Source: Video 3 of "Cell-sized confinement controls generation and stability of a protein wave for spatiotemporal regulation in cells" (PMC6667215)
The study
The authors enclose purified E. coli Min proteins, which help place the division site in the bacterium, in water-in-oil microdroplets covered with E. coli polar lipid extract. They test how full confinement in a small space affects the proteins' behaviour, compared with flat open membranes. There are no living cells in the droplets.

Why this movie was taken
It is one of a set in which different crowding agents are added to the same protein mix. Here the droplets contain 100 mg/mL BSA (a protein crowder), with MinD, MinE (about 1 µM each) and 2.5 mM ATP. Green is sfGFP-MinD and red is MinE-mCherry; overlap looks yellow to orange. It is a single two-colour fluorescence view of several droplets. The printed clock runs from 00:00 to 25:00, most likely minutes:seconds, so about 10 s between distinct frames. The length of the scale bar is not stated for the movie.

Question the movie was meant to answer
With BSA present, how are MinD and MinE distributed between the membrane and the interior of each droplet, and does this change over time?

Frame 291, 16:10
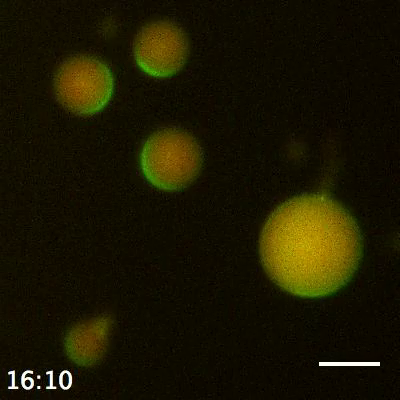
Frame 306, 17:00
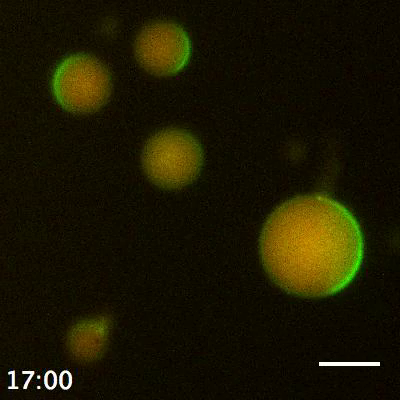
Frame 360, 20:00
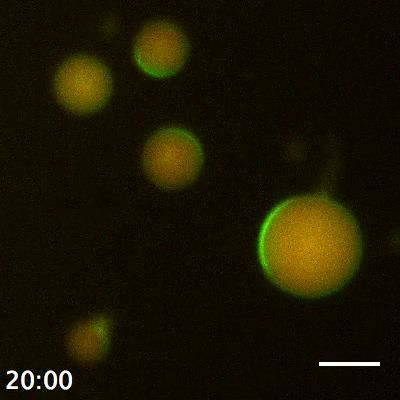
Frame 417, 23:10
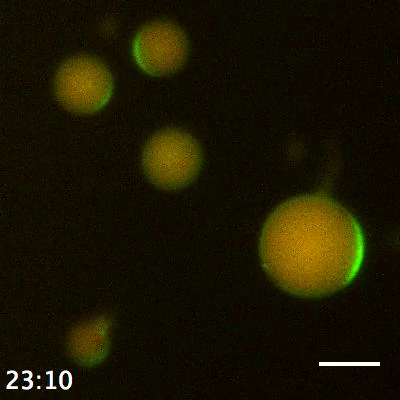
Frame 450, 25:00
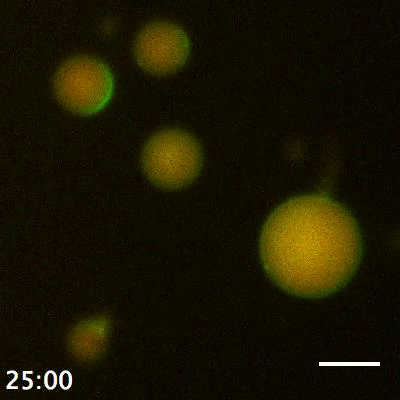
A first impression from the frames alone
The middle droplet's oscillation becomes one-sided: the right-hand MinD cap nearly vanishes while the left cap and the timing persist. Seen: early on, strong caps alternate on both sides (right at 01:20 and 03:30, left at 02:20). The right cap is about half as bright at 19:50-20:00, about a third at 22:40-22:50, and almost absent by 25:00. Left caps stay strong and still return every 160-170 s or so (18:30, 21:20, 24:10). Inference: simple tilting of a straight pole-to-pole axis should dim both caps, so losing one suggests something else. The right pole may have become less able to recruit MinD (lipid loss, retained MinE, adsorbed inactive protein). Alternatively the mode may be changing from two-pole switching to a pulsing or partly out-of-plane state. Half-cycles lengthen from about 67 to 80-90 s over the same interval. The switching and circling modes are known; a gradual one-sided failure inside a closed droplet is not explained by the background.

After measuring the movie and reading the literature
A fading MinD cap probably tipped from view
In one droplet the right-hand MinD cap fades in its last two appearances, but MinD still leaves the interior at both of those turns, so most of the missing cap has probably moved above or below the imaged slice.

The test that would settle this, a z-stack, does not exist, so the explanation below is inferred from one droplet.

In the middle droplet MinD moves between two opposite membrane caps. The right cap has an amplitude of about 41-58 grey levels in eight appearances, then 17 and 15 in the last two. The fading is therefore real, in 2 of 10 right-hand turns. The first reading needs two corrections: the left cap also falls, from 84 to 51, and the empty right side at 25:00 comes before the next right cap was due, at about 25:30.

Did the right pole stop collecting MinD? MinD that binds any part of the membrane must leave the interior. In the faded turns, 2 of 2, it still does: the drops are 12.3 and 11.8, against 14.7 just before, while the visible cap loses 67% of its signal. A model with half the binding at one pole predicts a much smaller drop than seen. A pole that has simply failed is thus unlikely as the main cause, though right turns do remove some 10-20% less than neighbouring left turns, so a modest weakening is possible.

I favour a turning axis, at about 65%. The two caps change angle together. With a slice off the equator, a tilt dims one cap more than the other without shrinking its interior drop (model). That answers the objection that tilting must dim both. The left droplet has a milder imbalance that partly recovers.

Several measurements speak against or fail to help. Green in the slice falls to 0.92 at the faded turns, but it was 0.93-0.94 in two early right turns with normal caps. The model expects the left turn to have the shallower interior drop, and in two late turns it had the deeper one. Thin binding over the whole membrane would also empty the interior; the far rim shows no extra ring, but this remains at about 15%.

The source paper plots the event without comment in the passages read. By timing, row 'A' of Figure 1D is this droplet, and after the minor cap fades it shows no clear caps beyond about 24 min. That fits a tipped axis or a stopped oscillation. The A and C letters seem exchanged, judged from positions read by eye. The supplements with BSA droplets show no one-sided fading.

Round E. coli cells are known to change oscillation direction, with lack of a preferred axis as the explanation (PMC1484588). What is left as new is one droplet example and a caution: in a single slice, a missing cap should be checked against the interior signal before a pole is called dead.

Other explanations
1. Right pole truly weaker (lipid loss, retained MinE, inactive protein), as main cause: about 12%; as a minor contributor it is not excluded. For: the slightly smaller right-hand interior drops. Against: drops far too large for the cap loss. Red rim at the cap is 3.8 and 3.4 in the faded turns against 2.5-5.1 before, so no MinE build-up, but this signal is noisy.
2. Right-turn MinD spread thinly over the whole membrane (partial pulsing): about 15%. For: empties the interior too, and in the model gives an interior ratio of 0.844 and a cap cut to about half, close to the data. Against: the far-side rim relative to the centre is 0.87 and 0.92 in faded turns, within the earlier right-turn range 0.79-0.96 and below the late left turns 0.95-0.97, so no extra ring is seen; in-slice total 0.92-0.93 against 0.974 modelled, though that total is not specific. This rival is weakened, not excluded.
3. Start of a circling wave: about 5%. Against: the interior still dips at every half-cycle, while in the circling top droplet it is nearly flat. Figure 9 plots the same contrast.
4. Focus change, drift, bleaching or display as sole cause: about 3%.

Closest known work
Nearest: PMC1484588 (opened, a check, passages). Round rodA- E. coli sometimes change oscillation direction; a stochastic model explains it because a sphere has no preferred axis. Same: free axis in a round container. Differs: living cells and a model, not a purified droplet. Left as new: only one droplet example, with interior MinD used to judge whether a lost cap still forms.

PMC7842281 (opened, a check, passages): the group's droplet protocol; standing-wave axes 'stochastically chosen', waves last at least 10 h, widefield microscope listed. No later axis turning in the passages read.

PMC9177070 (opened, a check, passages): changes between standing and travelling waves in artificial cells; about mode, not axis.

PMC9569390 (opened, a check, passages): in spherical vesicles FtsZ rings and pole-to-pole Min oscillations stabilise each other.

PMC5217063 (not opened; search listing): pole-to-pole, spiral and travelling modes in closed chambers.

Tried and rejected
Repeated or spliced frames: only 3-fold holding. Focus and drift: none found. MinE retained at the pole: no build-up, noisy. In-slice total green as proof of tilt: withdrawn, as early right turns gave similar values. Weak-pole and diffuse-binding models: the first fits poorly, the second remains possible. Saturation: the big droplet's left cap is near display maximum and was not used. Figure 1D rows by printed letter: timings fit better with A and C exchanged. Searches on one-sided poles and on axis reorientation in vesicles gave no direct match.

